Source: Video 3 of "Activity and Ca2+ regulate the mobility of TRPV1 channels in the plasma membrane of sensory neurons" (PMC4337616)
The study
The authors use optical recording of calcium entry through TRPV1, a calcium-permeable channel opened by capsaicin, to follow channel activity and position in the plasma membrane of isolated mouse dorsal root ganglion neurons and of cell lines.

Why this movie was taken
It shows native TRPV1 in one isolated mouse dorsal root ganglion neuron, whole-cell voltage clamped (−40 mV) and given 100 nM capsaicin in a bath with 2 mM calcium. The patch pipette loads the calcium indicator Fluo-4 (greyscale, brighter when calcium rises) and the calcium buffer EGTA. Thapsigargin was present to empty internal calcium stores. TIRF imaging shows only about 100 nm next to the coverslip, i.e. the cell footprint. Single panel; imaging began with capsaicin perfusion. About 33 frames per second; the printed clock runs from 0.00 to 18.18 s. Scale bar 5 µm. Small coloured lines are drawn on the images; the caption does not explain them, but they are probably software tracks, not fluorescence.

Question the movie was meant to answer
Where and when does Fluo-4 signal change in the footprint after capsaicin, and how do any local signals behave over time?

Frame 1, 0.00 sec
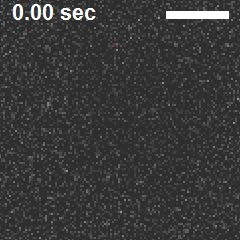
The plasma membrane on the underside of this sensory neuron is about to be tested for open TRPV1 channels. Dorsal root ganglion neurons of the nociceptor class use TRPV1 to detect noxious heat, acid and capsaicin. Capsaicin crosses the membrane, binds within the channel and stabilises its open pore, which passes sodium and calcium. Here the clamp at −40 mV keeps an inward driving force on calcium and prevents the neuron from firing, so voltage-gated calcium entry should be small. Fluo-4 should brighten where calcium enters, while EGTA captures calcium as it diffuses away, helping to keep each signal close to its source. With thapsigargin emptying the stores, release from the endoplasmic reticulum should contribute little, so a local flash would point to entry across the membrane. A non-saturating capsaicin dose should open only some of the channels.

At the start of perfusion, the footprint shows no local calcium entry that stands out: there is no clear focal spot, and the scattered bright pixels look like detector noise. TRPV1 is therefore probably mostly closed, or the drug has not yet arrived. Resting calcium cannot be read here, because the images sit on a flat black floor, as if the steady background had been subtracted; that would also hide the cell outline. Nor can this frame show where channels sit, because closed channels are invisible to this assay.

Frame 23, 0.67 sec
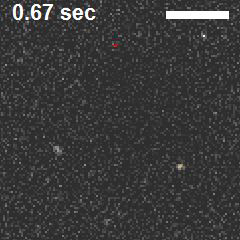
A few sites in the plasma membrane are now letting calcium in, probably through TRPV1 channels held open by capsaicin, while the rest of the footprint stays dim. One compact Fluo-4 spot is present by 0.12 s, nearly fades at 0.24 s, then returns at the same place and persists. A second, about 10 µm away, is bright by 0.48 s and stays on. A fainter site between them, about 4.7 µm from the first, flickers at 0.06 s and again from 0.24 to 0.42 s at one fixed place, so it is probably a brief opening rather than noise. Another weak spot shows from 0.24 to 0.36 s about 1.5 µm from where the second site then lights. A small compact spot has also just opened at 0.67 s, about 10 µm from the second site.

Each clear spot is only about half a micrometre wide, as expected if calcium enters at a point and EGTA and diffusion remove it within a short distance. The fade and return suggest that a channel, or a small cluster, closed and reopened; Fluo-4 alone cannot give the number. Neither persistent site travels appreciably in this half second, too brief to call the channels immobile. Store release is unlikely with thapsigargin present, but without a TRPV1 blocker the channel's identity remains an inference.

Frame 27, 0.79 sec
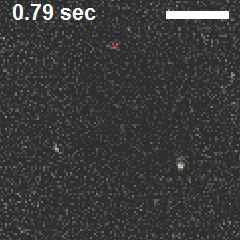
The two active membrane sites keep admitting calcium without spreading or shifting, so entry is still confined to a few points, probably where TRPV1 is open. One Fluo-4 spot stays strong in every frame. The other, about 10 µm away, is weaker and ragged but never clearly disappears.

The weaker site may conduct less often, contain fewer open channels or lie slightly farther from the coverslip, where TIRF illumination falls off. A drawn mark tints the stronger spot, so the contrast in brightness is only approximate. Because the footprint between the sites stays dim, calcium is probably being buffered and diluted close to where it enters.

Elsewhere, the small spot that opened at 0.67 s is stronger at 0.73 s and gone by 0.79 s. It stands well clear of the noise in both frames and keeps its place, so it is probably a third channel that opened for about 0.1 s. A faint patch now lies beneath a drawn track; it could be a brief opening, but it is too close to the noise to count.

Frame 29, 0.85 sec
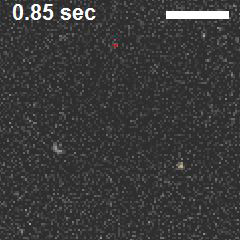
The neuron's membrane has changed little in these 60 ms: calcium still enters at the same two sites, probably through TRPV1. Because the first site's signal nearly vanished within about 0.1 s earlier, a closed channel's calcium seems to clear quickly. The persistent spots are therefore better explained by continuing or rapidly repeated openings than by leftover calcium, with entry roughly balanced by capture on EGTA and diffusion into the cell.

The weaker site's Fluo-4 signal looks broader and bent, but its centre has not moved measurably. With so few photons, that outline is more likely noise than a channel moving or a second one opening beside it. The stronger site also stays in place.

The faint patch beneath the drawn track has faded, so it was at most a brief opening and still does not count as a new active site.

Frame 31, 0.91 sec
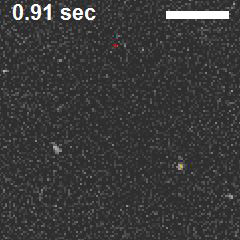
Calcium is still entering the neuron at the same two membrane sites, and neither has moved measurably in these 60 ms. The site that looked weak and bent now gives a fuller, more compact Fluo-4 spot around the same centre, which supports reading the bend as noise. Its modest recovery could reflect a channel spending more of this frame open, but photon noise could produce much of it. If the recovery is real, a fixed greater distance from the coverslip cannot explain it, although depth may still contribute to the site's lower average signal.

A small spot also appears about 4.7 µm from the other persistent site, where the previous frame shows nothing distinct. It is clearer than the background flickers seen so far and is probably another TRPV1 channel opening briefly, though one frame cannot show whether it is a recurring site. The rest of the footprint stays dim, so calcium has not visibly accumulated beneath the membrane.

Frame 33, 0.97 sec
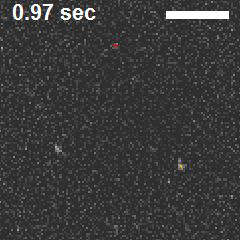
The neuron keeps admitting calcium at the same two membrane sites, probably through TRPV1, and no new site has clearly joined them in these 60 ms. The weaker site's Fluo-4 spot is a little smaller and dimmer again, so its recovery at 0.91 s did not last. A channel spending slightly less of this frame open could cause that, but a change this small is within the frame-to-frame flicker. Both centres remain in place.

The spot about 4.7 µm from the stronger site has fallen to the noise level. That fits a brief opening that has ended, since EGTA and diffusion should clear the calcium quickly after closure. The surrounding footprint stays dim, which suggests that about half a second of entry at both sites has not overwhelmed local buffering.

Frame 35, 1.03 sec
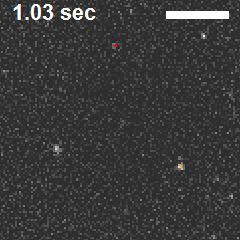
A third patch of the neuron's membrane is admitting calcium again, most likely through a TRPV1 channel that reopened within the last 60 ms. A compact Fluo-4 spot, about half a micrometre wide, lies roughly 10 µm from the stronger site and 15 µm from the weaker one, exactly where the brief spot of 0.67–0.73 s was; nothing stood out there at 0.97 s. It has a bright core and a dimmer rim, as a point source of calcium should, and its distance from both active sites argues against calcium spreading from either. A return to the same place suggests a channel that stayed in the membrane while closed, and so invisible.

The brief site about 4.7 µm from the stronger one also shows weakly again, which makes it a recurring opening too.

The weaker persistent site is brighter and fuller again, around the same centre, nearly matching the stronger one. This swing favours changing channel activity over fixed depth as the main cause of its dimness, though photon noise still contributes. The stronger site persists in place, and the membrane between sites stays dim.

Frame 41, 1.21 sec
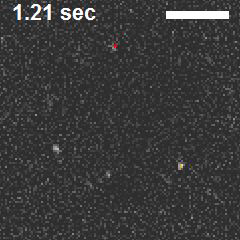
The neuron's third calcium entry site has shut off again, probably because its TRPV1 channel closed. Its Fluo-4 spot shrinks to a bright point by 1.09 s and is down to the noise by 1.15–1.21 s, fitting the rapid clearance seen when the first site closed. Because the site had already gone dark once and come back, closure is a better explanation than loss from the footprint.

The two persistent sites keep conducting in place. The weaker one dims through 1.15 s and refills by 1.21 s, while the stronger brightens between 1.09 and 1.15 s. Their opposite changes argue against a shared shift in focus or illumination and are consistent with independent gating plus photon noise.

A small spot roughly 5 µm from the weaker site is present at 1.15 s and more compact at 1.21 s. It lies where the fainter site flickered in the first half second, so it is probably the same channel reopening. Fluo-4 signal also borders the drawn mark at the patch first seen as a possible brief opening; that site may reopen repeatedly, though the mark obscures it.

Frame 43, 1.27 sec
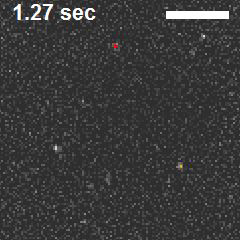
The neuron is still admitting calcium at the two persistent membrane sites, probably through TRPV1, while entry elsewhere stays brief or uncertain. The weaker site's Fluo-4 spot has narrowed to a bright core with a dim shoulder. Because its shape has varied this way before around the same centre, this does not show a channel moving or a second one opening.

The recurring site about 5 µm from the weaker one keeps a faint signal near the same place, but the signal is dimmer and stretched. Its channel may be conducting only part of the time or closing; the apparent stretch is too weak to read as movement.

The third site has lit again at the same place, with nearly the brightness it had while it was closing. This is its third appearance, which supports a channel that stays in the membrane and reopens. Fluo-4 signal still borders the drawn mark at the possible repeatedly opening site, which modestly favours real activity there.

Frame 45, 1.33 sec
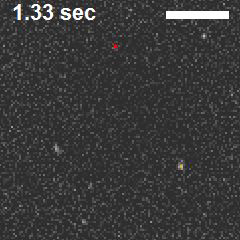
The neuron's third entry site keeps conducting. Its compact Fluo-4 spot is about as bright as at 1.27 s and in the same place, so the reopening has lasted at least two frames. That favours a TRPV1 channel that stayed in the membrane, closed and reopened over loss from the footprint, although a neighbouring channel opening there would look the same.

The recurring site about 5 µm from the weaker one has gone quiet: its signal can no longer be told from noise, as expected if a brief opening ended and EGTA and diffusion cleared the calcium. Another small spot, about 6 µm from the weaker site, stands out at 1.27 and 1.33 s and may be a new opening. A weak signal has also begun about 4 µm from the weaker site.

Both persistent sites keep admitting calcium in place. The stronger is slightly fuller, while the weaker is again elongated around nearly the same centre, within its usual flicker. The membrane between sites remains dim, so entry is still local.

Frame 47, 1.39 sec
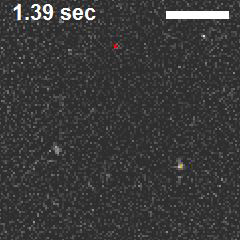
The neuron's third entry site is still conducting, so its return is a genuine reopening, probably of TRPV1, rather than a chance flicker. Its Fluo-4 spot holds the same position for a third frame, though it is little more than a bright core with a faint rim. The site shrank in a similar way just before it shut off earlier, but at this signal level noise could do the same.

The opening about 6 µm from the weaker site has ended after about 0.1 s. Weak signal remains about 4 µm from the weaker site and has returned at the recurring site about 5 µm from it. The weaker site itself has refilled from a stretched streak to a rounder patch about the same centre, again favouring fluctuating calcium entry and photon noise over channel movement.

The stronger site keeps admitting calcium in place. A faint smudge about 1 µm from it could be a neighbouring channel opening, but is too near the noise to count. Entry remains local.

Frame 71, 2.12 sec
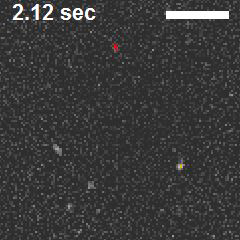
A fourth lasting calcium entry site has formed in the neuron's membrane, about 4 µm from the weaker site, probably where capsaicin is holding another TRPV1 channel open. Its Fluo-4 spot is clear from 1.45 s and is seen at the same place through 2.12 s, so it is not a chance flicker.

Other sites gate more briefly. The third stays lit, brightens at 1.64 s and is dark from 1.70 s onward. The recurring site about 5 µm from the weaker one is clear from 1.45 to 1.70 s and gone by 1.76 s. The site about 6 µm from the weaker one flashes again at 1.58 s. A signal about 8 µm from both original sites appears at 1.88 s, lasts about 0.1 s and has gone by 2.12 s. One more spot, new at 2.12 s, needs to recur.

Both original sites conduct throughout without travelling. The weaker one repeatedly elongates along the same diagonal, which noise alone would not do: two closely spaced channels or slight local motion are possible.

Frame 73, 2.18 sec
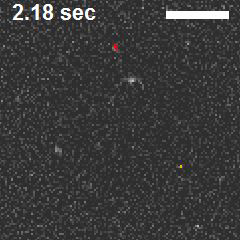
Calcium entry has shifted to different membrane sites within 60 ms, probably because some TRPV1 channels closed while another opened. At the stronger original site, Fluo-4 has collapsed to almost nothing around the drawn mark; the mark itself is not evidence of calcium. The site about 4 µm from the weaker one has dimmed to about a third of its signal, close to the noise. The unconfirmed spot from 2.12 s has vanished.

Meanwhile, a bright site has appeared about 8 µm from both original sites, at the place of the short-lived one from 1.88 s, so that one has probably reopened. Its bright core has a faint sideways extension, but one frame cannot separate movement, a neighbouring channel and noise. The weaker original site still conducts in place, though smaller. A strong new signal amid these losses argues against a general drop in focus or illumination and favours independent gating. The rapid darkening also indicates that the stronger site's persistence required continued entry; whether it has closed only briefly remains to be seen.

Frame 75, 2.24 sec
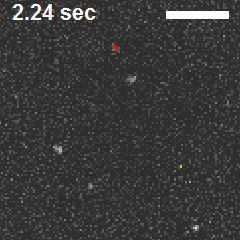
The neuron's calcium entry is still being redistributed among fixed membrane sites, as expected if individual TRPV1 channels open and close independently while capsaicin is present. The site about 4 µm from the weaker original one, nearly dark at 2.18 s, has a small Fluo-4 spot again in the same place, so its dimming was probably a brief closure, not loss of the channel. A compact spot about 5 µm from the stronger original site has grown from a faint hint at 2.18 s to a bright core. It is probably another opening channel, and a new one: the spot that flickered near the stronger site around 0.91 s lay about 3.6 µm from here.

The stronger original site remains nearly dark around its mark, making a missed single frame less likely. The site 8 µm from both originals stays put at nearly the same brightness but loses much of its sideways extension, so that shape gives no support for movement. The weaker original site refills, again along its usual diagonal, which keeps two close channels or slight local motion possible. Calcium still does not visibly build up between sites.

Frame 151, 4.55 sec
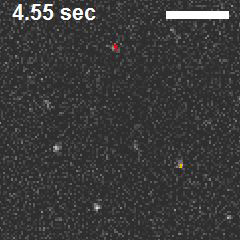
TRPV1 channels in the neuron's membrane are probably cycling between open and closed states, mostly where they sit, so calcium entry returns to known sites rather than wandering. The stronger original site, dark at 2.18 s, reopens for about 0.1 s around 2.45 s, flickers weakly, and conducts steadily again from 3.58 s, so its silence was a set of closures rather than loss of the channel. The site 8 µm from both originals stays on until 2.67 s, returns from 3.52 to 3.76 s and has stopped by 4.00 s; a short arc lights about 0.75 µm to one side of it at 4.36 s, probably another channel on the same strip of membrane. The site about 5 µm from the stronger original is gone by 2.67 s.

A site about 5.7 µm from the weaker original opens at 2.55 s and is now among the brightest. The known 4 µm site lies under 2 µm from it, and both conduct together in many frames, so these are separate sources, not one channel displaced; the 4 µm site is silent by 4.48 s.

A faint streak about 3.6 µm from the weaker original also recurs from 2.67 s. It is elongated while other spots look round, which argues against an optical cause; slight local motion or paired channels remain possible.

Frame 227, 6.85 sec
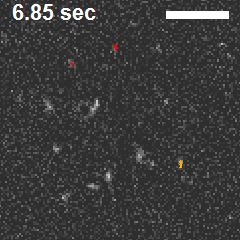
The neuron's calcium entry is being handed between more and more membrane sites as TRPV1 channels open and close independently. The recurring site about 4.7 µm from the weaker original stays on from about 5.3 s in its old place, while the bright site 5.7 µm from the weaker original shuts off by 5.45 s. The weaker original is lost from 5.03 s, flashes at 5.88 s and is clearly back in place from about 6.5 s. The stronger original brightens until about 5.4 s, then flickers: dark at 5.70 s, back at 6.12 and 6.67 s and nearly dark at 6.85 s. Its centre now lies about 0.3 µm from where it began while its neighbours have not shifted, so slow movement or a second channel opening beside it is possible.

Other Fluo-4 signals are drawn out, some over a micrometre, beside compact spots, which argues against blur. The brightest streak at 6.85 s lights from 6.55 s where 6.42 s shows no clear spot. A spot near the centre, seen from 5.70 to 6.18 s, is followed at 6.42 s by one 2.6 µm away. No signal crosses the space between them, so a second channel is likelier than travel. The streak 3.6 µm from the weaker original keeps its place and diagonal, suggesting confined motion or paired channels.

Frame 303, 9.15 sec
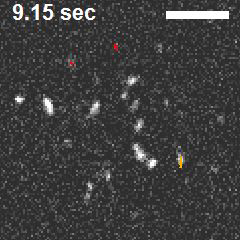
The neuron's calcium entry has strengthened, probably because more TRPV1 channels now open or stay open in capsaicin. More sites conduct at 9.15 s, and the streak 3.6 µm from the weaker original brightens about threefold without leaving its place. Increasing Fluo-4 loading from the pipette may contribute, but the site 4.7 µm from the weaker original does not brighten, so activity is changing locally.

The streak that dominated at 6.85 s falls to weak flickers from about 7.5 to 8.5 s, then returns in the same place along the same diagonal, which favours channels confined to one patch, or a close pair. The spot near the centre seen at 5.70 s also reopens in place, and from 7.39 s it conducts together with the one 2.6 µm away, showing separate sources. So do two central sites just over 1 µm apart, which trade dominance at 7.27 and 7.64 s but share frames at 7.39 s and steadily from 8.36 s.

The site 8 µm from both originals reopens and is strong by 9.15 s. The weaker original conducts until about 8.8 s, flickering, and is lost by 9.15 s. The stronger original has drifted further, to almost 0.7 µm from its starting centre, and is more elongated; the other fixed sites hold within about 0.1 µm. That could be a slowly moving channel or new openings farther along the same strip.

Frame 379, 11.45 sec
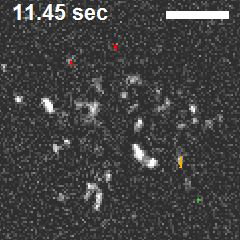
Calcium entry now reaches more of the neuron's footprint, and the Fluo-4 signal above background has nearly doubled since 9.15 s, probably because capsaicin is still recruiting TRPV1 openings at scattered sites. The two central sites stay on in place, with signal between them by 11.45 s. Meanwhile a bright streak 5–6 µm away loses about three-quarters of its signal between 9.57 and 9.70 s, stays weak for almost two seconds and is rising again at 11.45 s. Continued Fluo-4 loading may reveal weak sites, but it cannot explain so abrupt a loss, which looks like one or more channels closing. No overall desensitisation is visible.

About 5 µm on another side of the pair, separate spots, including known sites 4 and 5.7 µm from the weaker original, give way to an arch by 10.67 s that keeps its shape. Smearing over a micrometre within one 30 ms frame would require diffusion far faster than is usual for membrane proteins, unless frames were averaged. Several channels along a curved strip of membrane, or calcium confined where the cell lies closest to the glass, are likelier. Slower movement between frames remains possible, and a new spot that opens at the edge around 11.15 s can be followed for that.

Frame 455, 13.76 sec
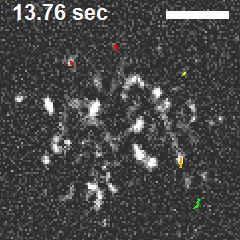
Calcium entry is still growing across the neuron's footprint, probably because TRPV1 openings in capsaicin are becoming more frequent. The streak that had dwindled rekindles in place within about 0.1 s, reaching full strength by 11.52 s and holding it, so its loss was a temporary drop in channel activity, not lasting desensitisation. A site about 5 µm from the central pair becomes a strong, compact spot by 12.61 s and persists.

One edge site behaves differently. Its spot, opened around 11.15 s, shifts step by step along its drawn track, by about 0.75 µm, between 11.4 and 12.5 s, and is gone by 12.7 s. Intermediate positions are lit on the way and the original place goes dark, so this is the clearest sign yet of an open channel moving in the membrane. Such a pace is compatible with mobile TRPV1 tracked in HEK cells (PMC8395219).

Weak Fluo-4 signal now also links fixed sites. A tail beside one bright spot recurs from 12.24 s, a broken thread runs from the new strong site toward the marked one, and a ring has formed near the weaker original. These shapes build up without their bright sites moving, as expected if calcium and gradually loaded dye reveal narrow strips close to the glass, or if channels are strung along them.

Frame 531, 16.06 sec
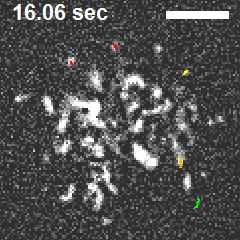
Calcium entry is still spreading through the neuron's footprint, probably because more TRPV1 channels are open or open longer in capsaicin. The rekindled streak extends into a bright band. From about 15 s a pair of patches strengthens about 3 µm from it, and the central pair merges into one bar. Fluo-4 loading may add to this, and the brightest patches now reach the top of the display range, so merging is partly a display effect. The small square black hole inside the band is not a gap in membrane contact: it is dark and noiseless from the first frame with edges sharper than the optics allow.

Local activity also falls: the ring about 4 µm from the streak breaks up by 14.55 s, leaving a compact patch near its former rim at 16.06 s, while part of the thread to the marked site fades. Because these losses stay local while the summed signal rises by more than half, they reflect local changes in activity rather than overall desensitisation, and they argue against dye loading alone.

The arch dims by about a third at 14.55 s but returns with the same outline, supporting a fixed membrane layout over roaming channels. Once openings become this dense, calcium from neighbouring channels probably overlaps, so a patch can no longer be taken as one channel. Several isolated spots at the edge remain compact.

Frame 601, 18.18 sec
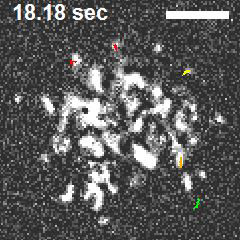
Calcium entry keeps strengthening through the end of the recording, probably because capsaicin is still increasing the number of open TRPV1 channels, with Fluo-4 loading perhaps adding to the signal. The paired patches fuse into one oblong by 17.09 s, the thread to the marked site refills, and weak signal fills much of the area around the central bar. The bright patches are at the top of the display range, so further growth there is hidden, yet the lanes between patches stay far dimmer. That supports a fixed layout of close membrane contact; denser channels in those strips remain possible.

At the edge, one marked site's Fluo-4 centre jumps about 0.4 µm to one side between 16.5 and 16.9 s and then holds, while a neighbouring marked spot stays put. That rules out general drift. A single quick step could be a channel hopping, or one closing as a neighbour opens. A peripheral streak meanwhile shrinks to a small spot, so local activity still falls in places, but there is no sign of overall desensitisation within 18 s.

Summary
TRPV1 in this nociceptor-type neuron is probably the pathway by which capsaicin lets calcium in. The clamp maintains the driving force, thapsigargin limits store release, and EGTA with diffusion keeps each Fluo-4 signal near its source. Without a blocker, or the current trace alongside, channel identity is inferred.

No local entry stood out at 0.00 s; resting calcium cannot be read because the background appears subtracted. Isolated half-micrometre sites then opened, the first persistent ones by 0.12 and 0.48 s, and some switched off and on within a few frames. A third site opened at 0.67–0.73 s, at 1.03 s and again from 1.27 to 1.64 s, always in the same place. One original site went silent at 2.18 s, flashed around 2.45 s and conducted steadily again from 3.58 s, so a dark site can be a closed channel that is still present.

By 6.85 s there were many sites, some drawn out. From about 9 s activity strengthened, and by 18.18 s most sites had merged into bands and patches separated by dimmer lanes. More TRPV1 opening probably drove this, with continued Fluo-4 loading as a possible contributor. Overall desensitisation was not visible.

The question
The movie answers most of this. It clearly shows where and when: compact sites within the first second (0.67–1.03 s), scattered recruitment (6.85 s), then bright, uneven coverage (18.18 s). It also shows sites flickering and reopening in place (0.67–1.64 s and 2.18–4.55 s), as expected of channel gating. One streak lost three-quarters of its signal within about 0.1 s near 9.6 s and regained it as fast at 11.5 s, which dye loading cannot do.

Most sites that can be followed stay put to within about 0.1 µm for seconds, but not all. An edge spot moved about 0.75 µm along its track between 11.4 and 12.5 s, the best case for a mobile open channel. The stronger original site's centre drifted almost 0.7 µm between about 3.6 and 9 s while elongating, and one marked site jumped 0.4 µm near 16.7 s; neighbouring openings could explain both. Streaks are weak evidence for motion. Once patches merge and reach the top of the display range, individual channels cannot be followed, and neither channel number nor the share of the increase due to dye loading can be extracted.

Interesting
1. Late calcium signals form bands and patches with fixed outlines, and much of the early activity (around 7 s) lies inside what become the brightest parts of the final footprint. They may map close membrane–glass contact or channel-rich strips. I am moderately confident the layout is real, unsure of its cause. The small square black hole in one band is an image artefact and no part of it. A membrane dye in TIRF or interference reflection, compared with labelled TRPV1, would separate the two causes.

2. Entry kept growing for 18 s with 2 mM calcium outside and no overall desensitisation. With 1 µM capsaicin and 1.8 mM calcium, TRPV1 currents, including those of sensory neurons, desensitise almost completely, and in HEK cells typically on the order of seconds, despite 1 mM EGTA in the pipette (PMC3279049). The lower dose here, slow drug access under the cell or stronger buffering could explain the difference; confidence is moderate because dye loading confounds it. Simultaneous current recording, a fully preloaded cell and a range of capsaicin doses would test this.

3. Most open sites are stationary while a few seem to move. In HEK cells TRPV1 mobility falls within minutes of capsaicin (PMC8395219), so calcium entry itself may help to hold channels. Confidence is low, because a calcium signal shows only open channels. Following labelled TRPV1 and calcium together, before and during capsaicin, would distinguish trapped channels from ones that were never mobile.

